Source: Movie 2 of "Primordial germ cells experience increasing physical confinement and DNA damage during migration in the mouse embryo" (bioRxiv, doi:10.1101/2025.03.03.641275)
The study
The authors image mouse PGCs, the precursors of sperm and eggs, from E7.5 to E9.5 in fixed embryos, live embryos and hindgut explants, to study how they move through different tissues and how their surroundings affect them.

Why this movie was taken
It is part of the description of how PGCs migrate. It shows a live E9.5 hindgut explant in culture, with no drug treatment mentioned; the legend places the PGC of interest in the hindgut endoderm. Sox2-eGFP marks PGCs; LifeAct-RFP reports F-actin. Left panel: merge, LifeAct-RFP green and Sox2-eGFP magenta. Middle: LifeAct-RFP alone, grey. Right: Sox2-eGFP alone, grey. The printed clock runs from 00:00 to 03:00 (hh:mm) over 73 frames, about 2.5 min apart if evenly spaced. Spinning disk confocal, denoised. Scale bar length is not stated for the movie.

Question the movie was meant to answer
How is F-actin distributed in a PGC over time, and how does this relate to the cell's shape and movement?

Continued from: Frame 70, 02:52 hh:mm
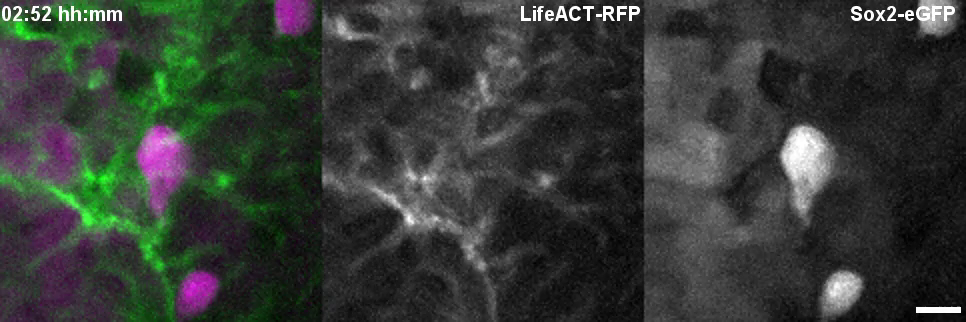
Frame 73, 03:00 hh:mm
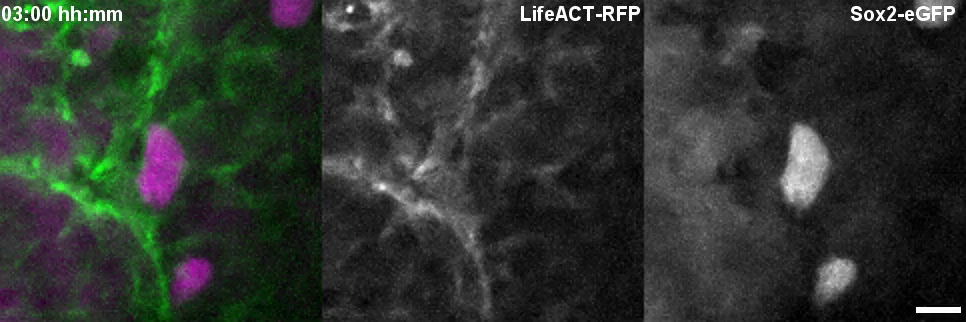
The elongated PGC ends the movie by filling its tapered front with body contents and drawing in its rear, giving a compact block with no dominant protrusion. The neck widens from 02:52, and by 02:57 the cell is bean-shaped, with a notch and a small corner on the flank facing the somatic F-actin mesh. By 03:00 the notch has filled and the corner and tip have blunted. Measured against the lower PGC and the somatic cells, which drift together, the tip holds its place while the rear gains roughly a seventh of the cell's length. This would suit rear contraction, but the F-actin overlapping the rear at 02:52 is gone by 02:55, so it is weak evidence for a lasting contractile cap. The central and lower PGCs dim at 02:57, so refocusing may contribute.

Over three hours, F-actin repeatedly marks thin, short-lived processes, some of which cytoplasm then fills. Against the tissue, the body later shifts toward several of these fronts in turn, so actin-rich fronts here lead short, changing steps rather than one sustained course.

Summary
PGCs move by extending thin processes between somatic cells, moving cytoplasm into some of them and then drawing up the rear; polymerising actin could push the processes out, and cortical contraction could fill them and pull in the rear. The followed PGC repeated versions of this for three hours. The movie keeps it centred, so its travel shows only against the somatic cells and other PGCs. An actin-tipped process at one end (00:07–00:22) filled and lost its F-actin by 00:30, and by 00:42 front and rear had both advanced that way by roughly 0.4–0.5 of a cell length. A new protrusion arose on its convex side (00:45–00:47), then activity switched to a side branch with two actin-rich prongs (01:00–01:05). By 01:27 the body had shifted about half a cell length in that new direction. A flank process (01:27–01:45) filled into a cone (02:00) that blunted, with a small body shift that way by 02:17. An underside process (02:25–02:30) became a broad lobe (02:37), and the rear followed by about a quarter of a cell length by 03:00. The PGC thus travelled in short steps and turned each time it changed fronts. A rounder PGC nearby extended a process early, then became spherical. Focal shifts and uneven tissue drift limit the later displacements most.

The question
Largely answered for one cell. F-actin is uneven and changeable: it is sparse in the PGC body and concentrates in thin Sox2-eGFP-positive processes, especially at their tips (00:17, 00:47–00:55, 01:05, 02:27). It often fades once cytoplasm fills them (00:25–00:30, 01:55–02:00, 02:30–02:37), leaving blunt ends with little actin. F-actin therefore tracks protrusion and elongation. Its link to movement is delayed: the rear advanced mainly after the process had filled (00:30–00:42, 02:37–03:00) or while the front was being remodelled (01:05–01:22). Enriched actin does not by itself predict growth, since it also gathered as a process shortened (02:07–02:17). Rear F-actin was brief and ambiguous (02:47–02:52). Somatic cells also carry LifeAct, so cortical actin at shared borders cannot be assigned, and causes such as polymerisation and contraction were not tested.

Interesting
1. Actin first, contents second, rear third. F-actin marks a process before the body fills it, and the rear comes up later, so protrusion, filling and rear advance may be separate steps. Moderately sure of the first two, which recurred about three times; less sure of the third. Faster 3D imaging with a PGC-only actin and membrane reporter, plus Arp2/3, formin or myosin inhibition, would test it.

2. A process between PGCs. A thin process, probably from the rounder PGC, reached close to the other around 00:30–00:37, and its owner rounded up after it was lost at 00:42. It might carry contact or tension. Low confidence, since contact was unresolved. Mosaic membrane labels and laser cutting would show whether the cells touch and recoil.

3. Exploration beside a somatic actin band. Many later processes pointed toward an actin-rich somatic mesh, seen as continuous cables at 03:00, without the body clearly crossing it. This could be a tissue boundary that PGCs probe or that turns them. Low confidence, because the band's identity is unknown. Laminin and E-cadherin staining, then local ablation or matrix digestion, would test it.

